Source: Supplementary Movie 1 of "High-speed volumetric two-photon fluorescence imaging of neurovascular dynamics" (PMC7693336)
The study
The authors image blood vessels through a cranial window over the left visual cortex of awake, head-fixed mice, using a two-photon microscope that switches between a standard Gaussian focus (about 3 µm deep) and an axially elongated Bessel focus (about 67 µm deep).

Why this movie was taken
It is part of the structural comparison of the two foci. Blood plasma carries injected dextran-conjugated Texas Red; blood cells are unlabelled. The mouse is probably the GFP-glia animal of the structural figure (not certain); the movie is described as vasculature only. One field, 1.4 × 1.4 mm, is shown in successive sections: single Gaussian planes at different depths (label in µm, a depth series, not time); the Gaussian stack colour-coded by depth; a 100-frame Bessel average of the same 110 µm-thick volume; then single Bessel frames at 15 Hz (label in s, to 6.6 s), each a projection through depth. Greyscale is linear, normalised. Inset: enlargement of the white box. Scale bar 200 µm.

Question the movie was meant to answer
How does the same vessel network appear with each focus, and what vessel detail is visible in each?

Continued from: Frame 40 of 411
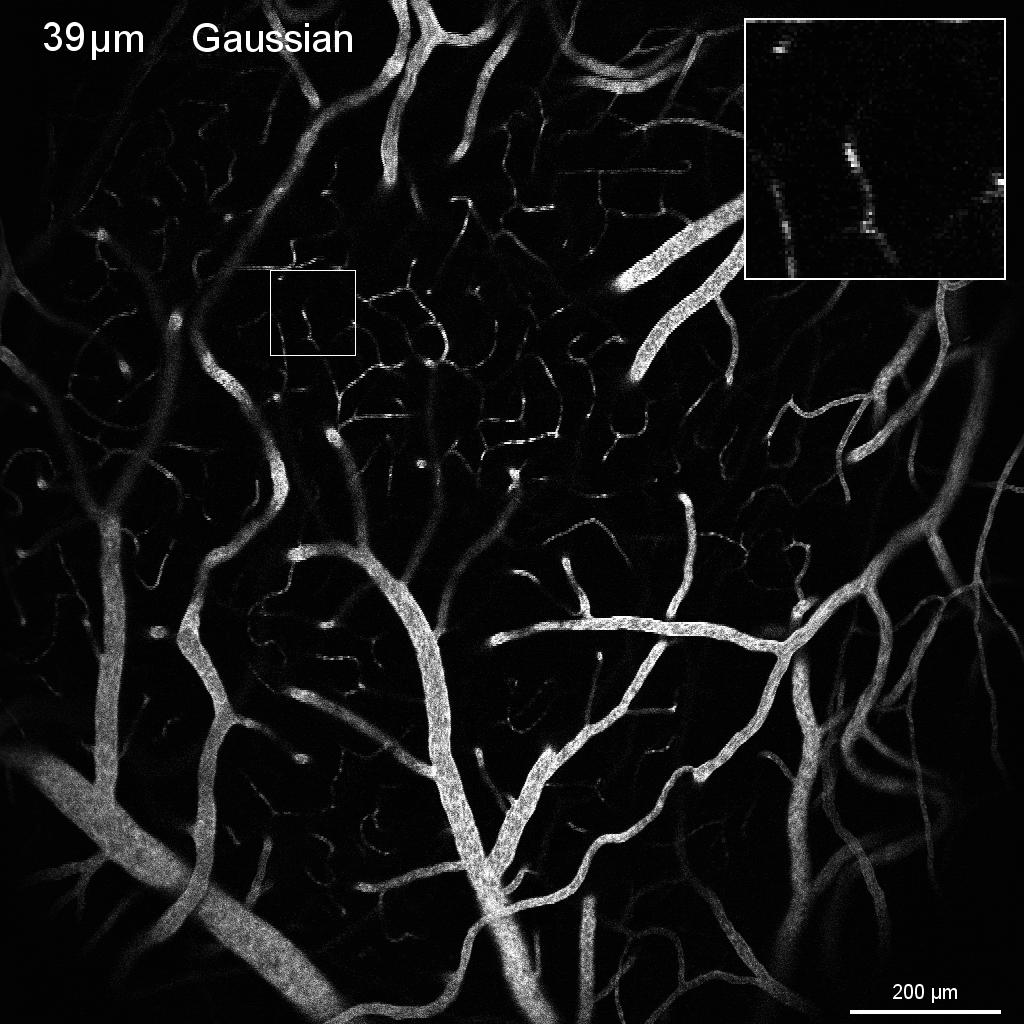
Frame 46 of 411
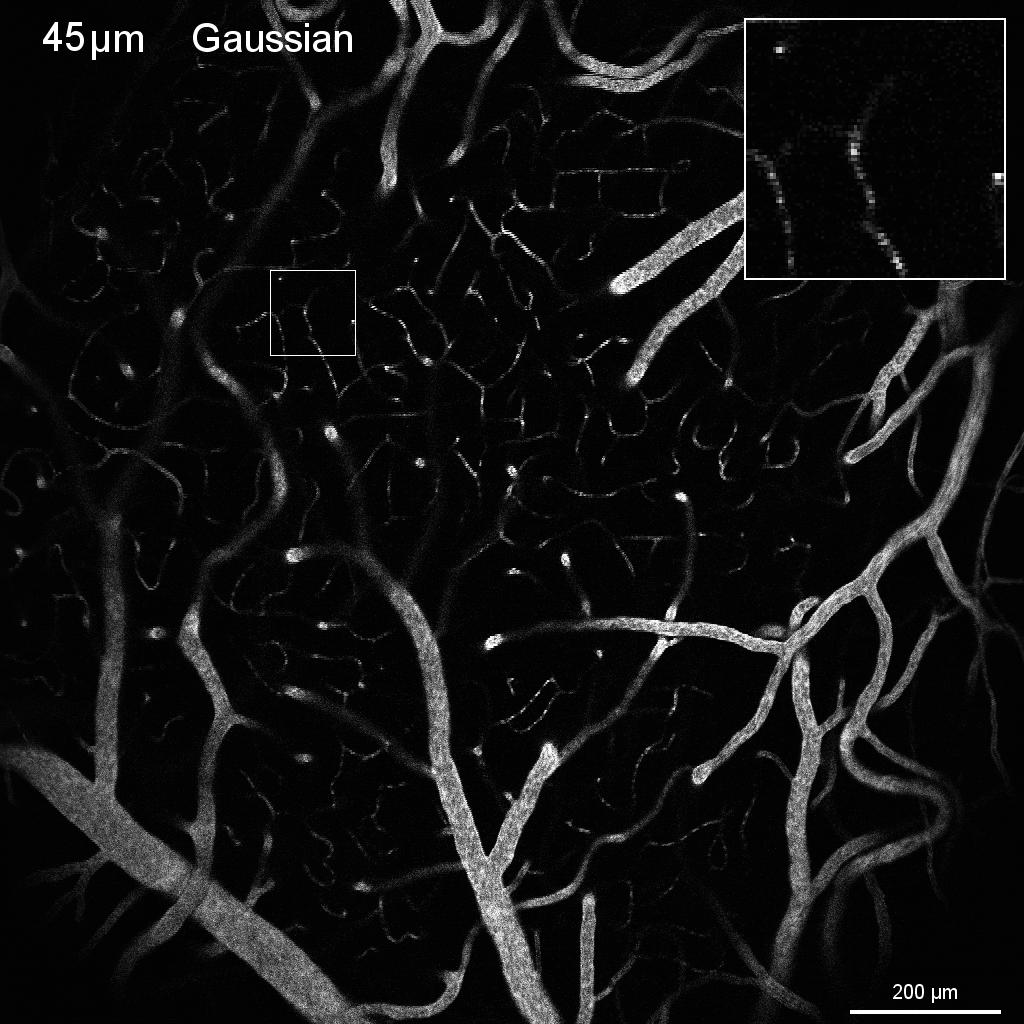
The focus now passes below the winding vessel where it crosses the pial tree, so its plasma vanishes over the trunk while the trunk stays continuous: the two cross and do not join here. At the other crossing, the V's second arm fades along its length but stays bright on both sides of the straighter branch. It therefore dips beneath that branch and continues beyond it, which strengthens the two-layer reading. A third crossing appears at the widest trunk, where the long S-shaped vessel whose high point lit first passes across and shades it from above. The S-shaped vessel may therefore be arterial too; arterial and venous identities remain probable.

The winding vessel dims beyond a persistent blunt end, and the V's second arm does the same where a thick segment meets its thinner continuation. Penetrating vessels probably leave here mid-course, so surface vessels exchange blood with the cortex along their length as well as at their tips.

Capillaries lengthen and multiply between these sites, including a looped pair beside the V. In the inset, the central capillary now reaches the lower edge and extends upward, with a neighbour sharpening beside it, placing the formerly empty tissue between supplied paths.

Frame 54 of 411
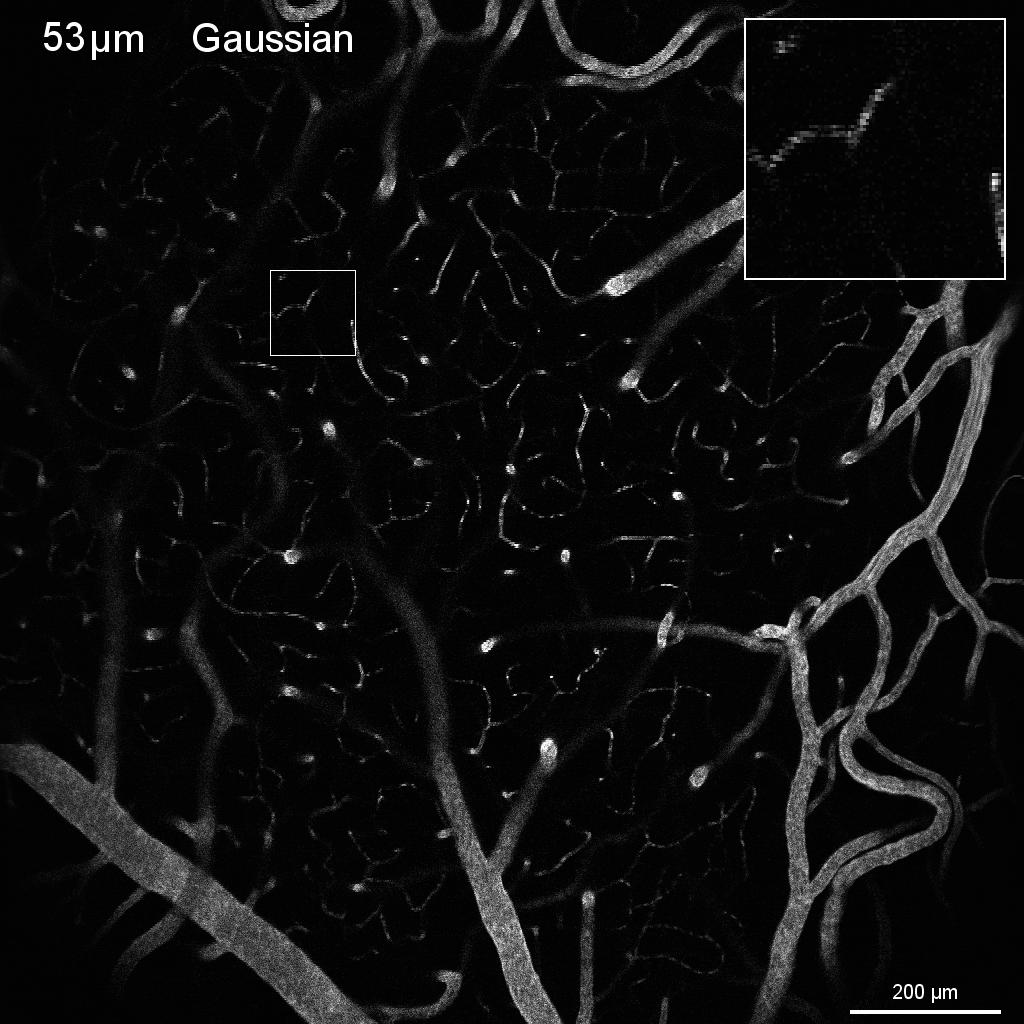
The focus now sinks through the lower side of the V-shaped tree, so the plasma in both arms fades toward the junction while their tips stay almost in place as bright spots. Over another 8 µm this supports steep descent into cortex, including the mid-course vessel on the V's second arm.

The two-layer reading also gains direct support. Where that arm meets the straighter branch, the shallow branch dims and a short bridge of plasma sharpens, showing the bottom of the dip beneath it. At the next fork of the same system, another trunk extends under the fading vessel and links small branches there. This fits arteries above veins, but flow direction remains untested.

Fine vessels now seem to run into several penetrating tips, which still favours venules. In the inset, a link sharpens between the central capillary and its neighbour as their lower portions fade: they are branches of one network, offering blood connected routes through the tissue.

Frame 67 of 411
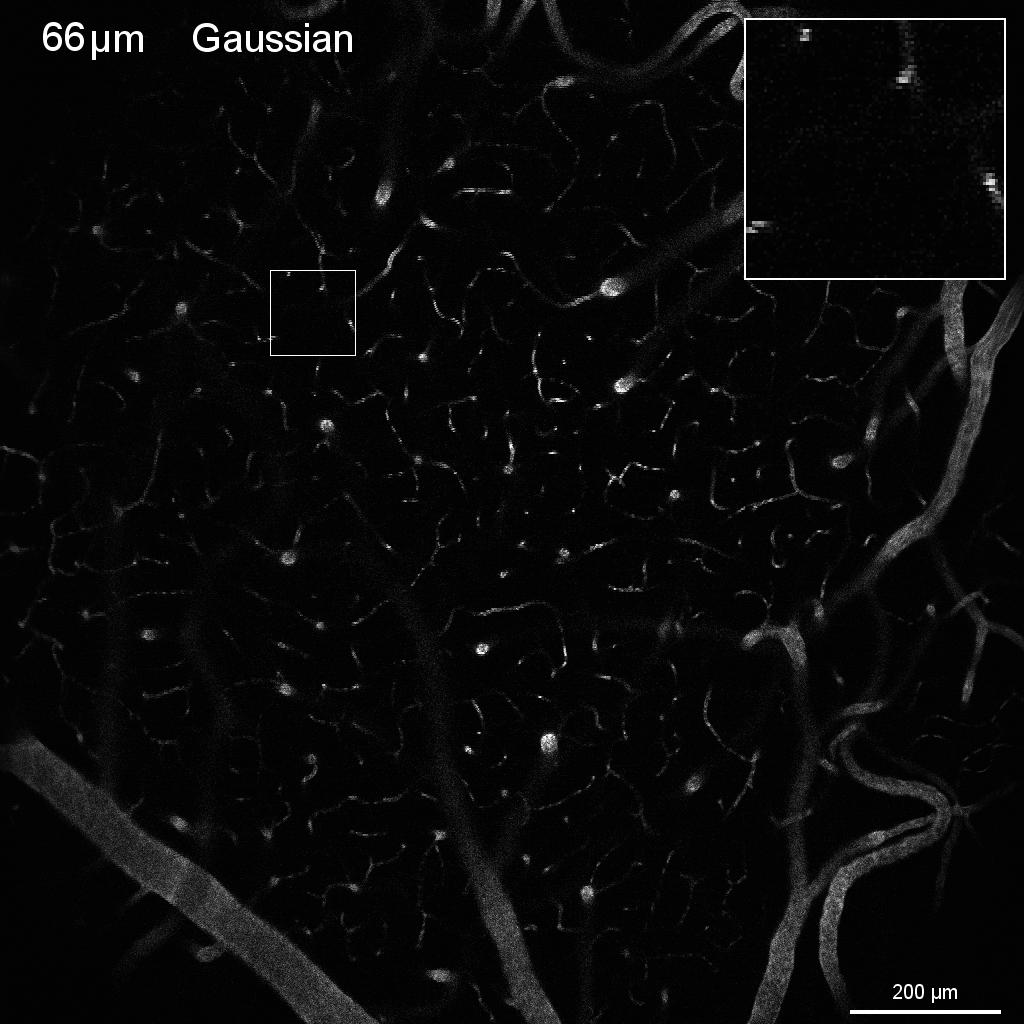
The focus has largely left the surface vessels in the centre and now lies within the capillary bed that feeds and drains the upper cortex. Both arms of the V fade further, yet their tips persist as compact plasma cross-sections almost in place over another 13 µm, confirming that they descend steeply. The bridge at the crossing also fades, so the dip bottoms out within this interval.

The trunk that runs beneath the next fork dims mid-length while its end forms a bright hook with a blunt tip, probably another dive into cortex. The shallower side trunk fades before it reaches the hook, which supports two stacked vessels rather than one. One capillary curves away from a penetrating tip, and shorter branches touch others. Such joins just below the surface favour venules, still without flow evidence.

In the inset, the diagonal capillary fades by about 62 µm and a different one enters from above, continuing a branching path outside the box. The edge segment loses the lower end that ran on outside the box, while a wider vessel approaches its upper end with a gap still between them. Short dashes and dots elsewhere are pieces of winding capillaries, not interruptions in perfusion.

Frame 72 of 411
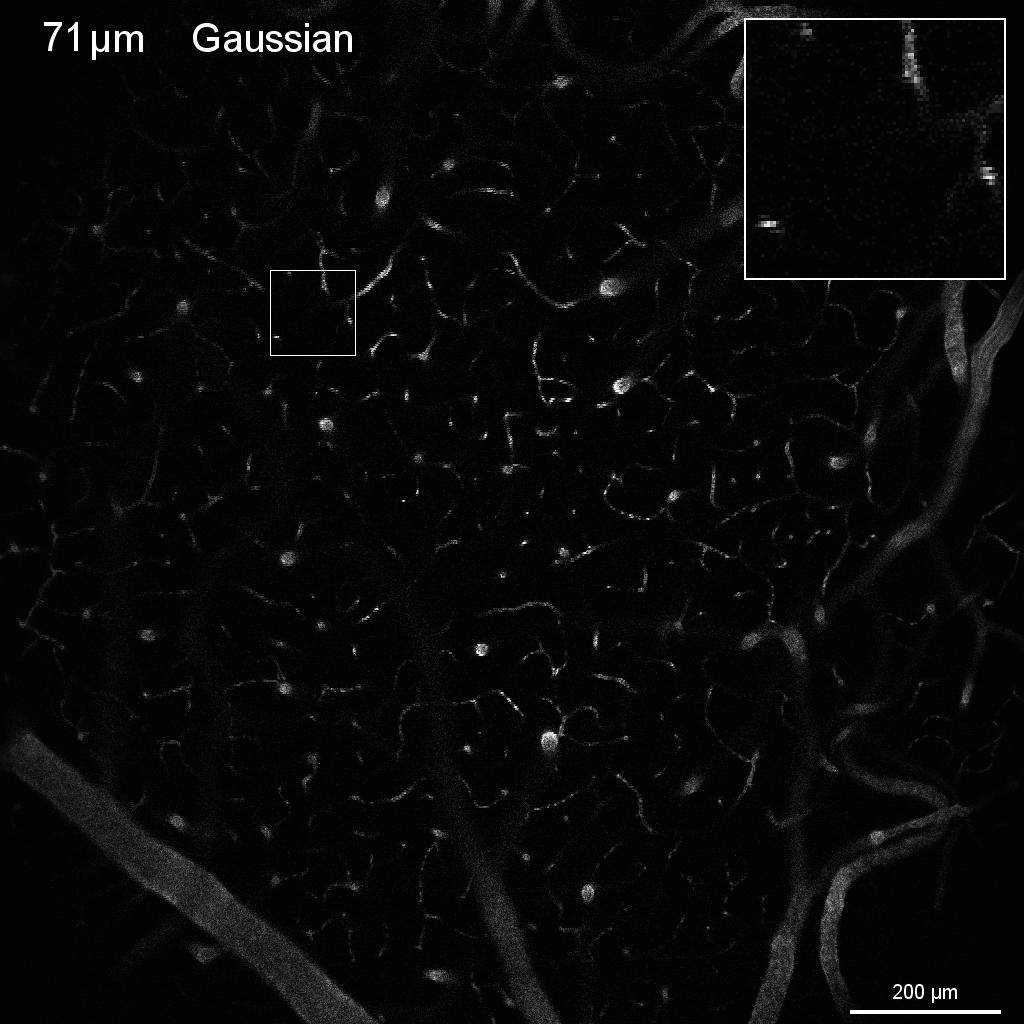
The network now shows surface vessels exchanging blood with capillaries through side branches along their descent. Over 5 µm the compact plasma cross-sections hardly shift, as expected of steep penetrating vessels. Around the brightest, which is the vessel that dives mid-course from the V's second arm, a looping capillary and a straighter one sharpen until both seem to meet its wall. A capillary also curves up to a smaller cross-section near the centre, and another runs to one beside the hooked trunk. Several thin joins just beneath the surface would suit ascending venules draining the upper cortex, and so favour a venous V, but arterioles branch here too and flow direction remains untested.

The hook and the winding surface vessels dim gradually as the focus passes below them. In the inset, the upper capillary lengthens downward, and a faint signal appears between its lower end and the edge. It probably bends there toward the brighter vessel just outside, a connection deeper planes can test.

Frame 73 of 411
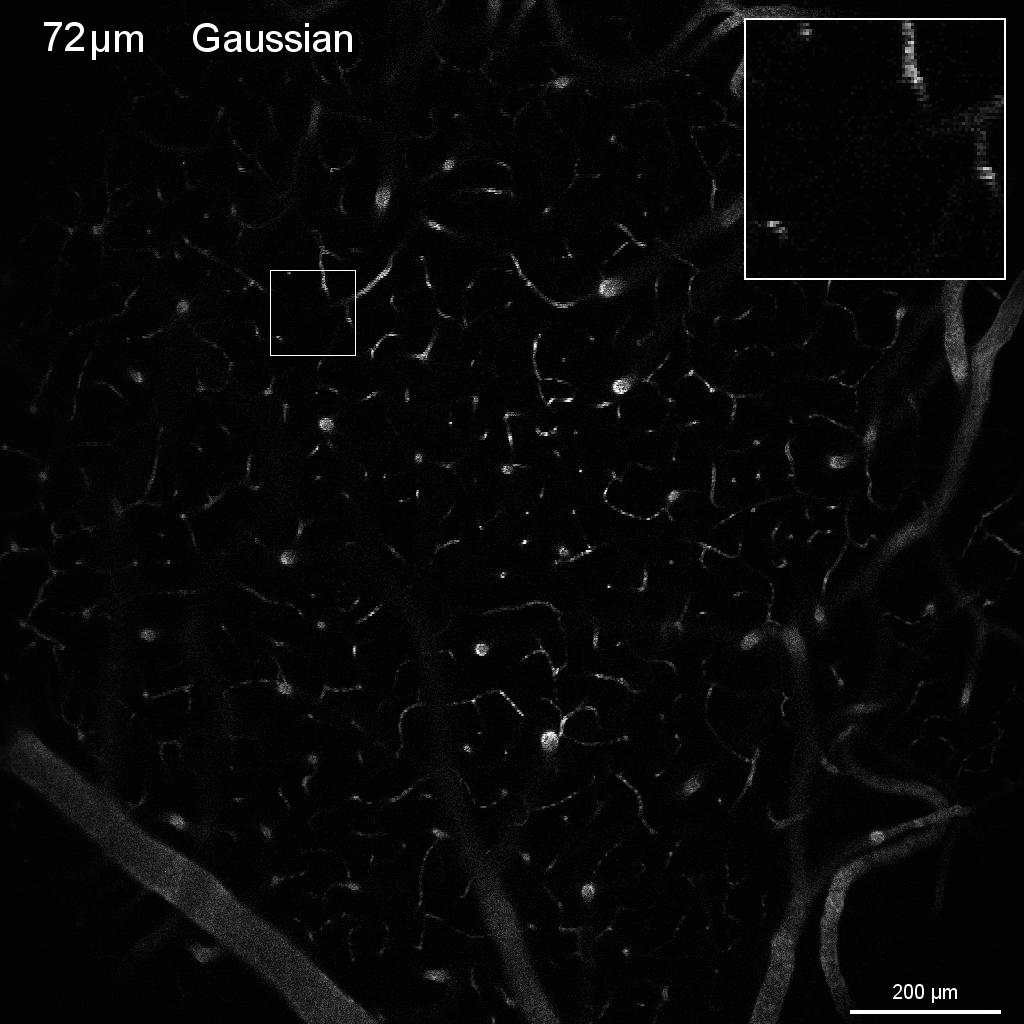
Moving 1 µm deeper, the focus samples almost the same capillary bed, so the system shows no visible response. Penetrating vessels keep their positions and apparent calibre, as expected of steep plasma columns.

The clearest gain is in how capillaries connect. In the inset, plasma at the edge now forms a bent path, linking the vessel just outside the box to the small bright segment below. The upper capillary still stops just short of it. The earlier faint signal therefore belongs at least partly to this bend, and a three-way junction is possible but unproven.

Near the wide trunk across the field, one winding capillary sharpens up to an elongated penetrating vessel, while another leaves its lower end. Such thin joins distribute blood to, or collect it from, the upper cortex; their direction remains unknown. Slight changes in the dashed capillaries could reflect depth, passing blood cells or scan noise, so they do not measure flow.

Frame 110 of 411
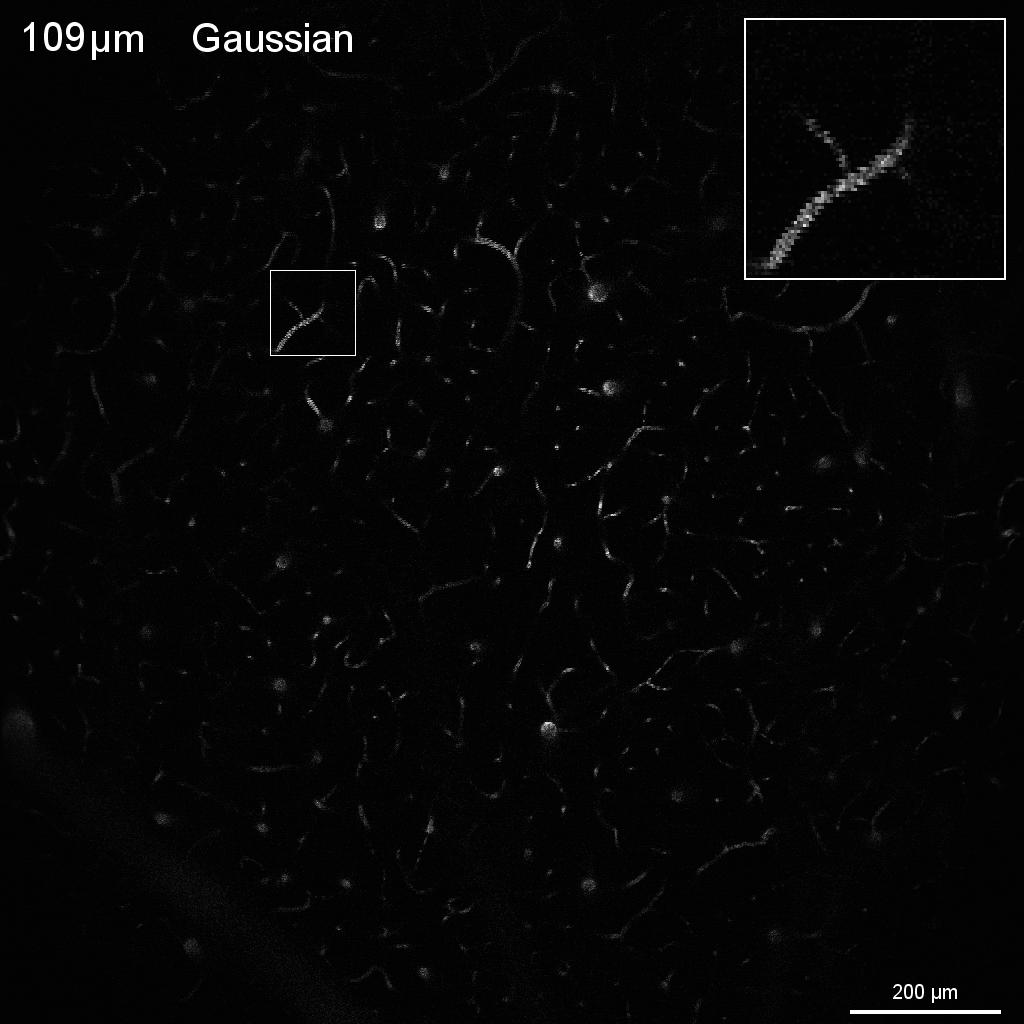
The cortical microcirculation now fills almost the whole section, because the focus descends 37 µm beneath the last surface trunks. Penetrating vessels persist as compact plasma cross-sections, drifting only slightly, while the trunks that joined them fade. A broad branch at the side narrows to one spot as the surface part fades, and the widest trunk leaves a rounded spot at its end, so both probably turn down there.

These columns connect with capillaries at several depths: the brightest now has a curved side branch absent at 72 µm. Elsewhere, smooth curved vessels of about 8–10 µm carry thinner side branches, probably arterioles or venules just upstream or downstream of capillaries.

In the inset, the upper capillary reaches the bend by about 78 µm, supporting the suspected junction. One branch slopes out through the lower edge, while a wider one descends diagonally across the centre, where another capillary joins it by 103–109 µm. Each plane therefore holds only fragments of a continuous network; flow direction remains untested.

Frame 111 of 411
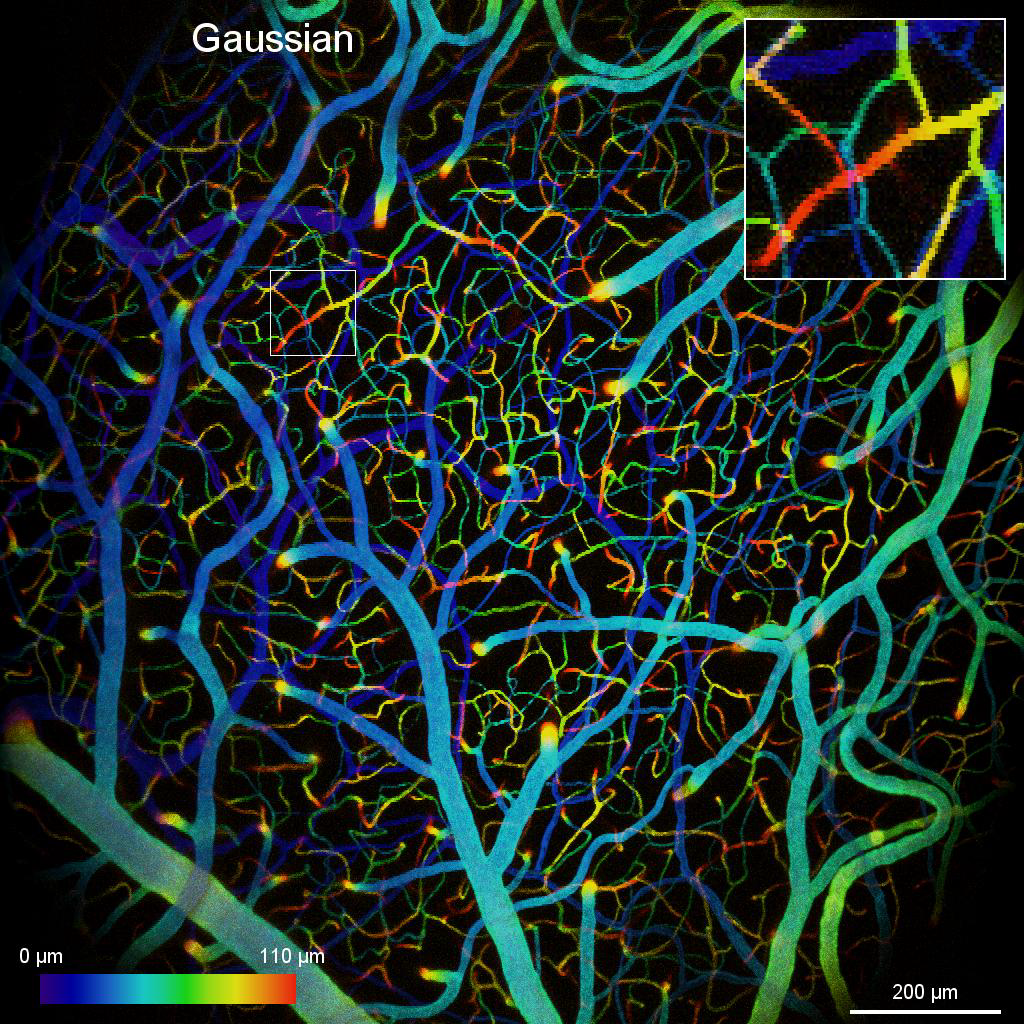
Stacked by depth, the fragments become one layered circulation: a shallow, probably meningeal mesh, pial trees mostly about 25–60 µm down, and winding capillaries through the cortex below. This is the earlier depth series combined, not a change in perfusion, and dim deep planes now appear as strong as shallow ones.

The V's tips, and the vessel leaving its second arm mid-course, run from surface depth to near the bottom within a short lateral distance, confirming that they dive into cortex. The widest trunk likewise deepens sharply at its far end. Surface vessels lie progressively deeper toward one side, supporting the sloping brain surface.

In the inset, the wider vessel descends from roughly 80 to 105 µm, the upper capillary joins it higher up and another joins near the centre. A shallower capillary, at about 40 µm, only overlaps it there. Depth coding separates such crossings, but not arteries from veins, as flow direction remains untested.

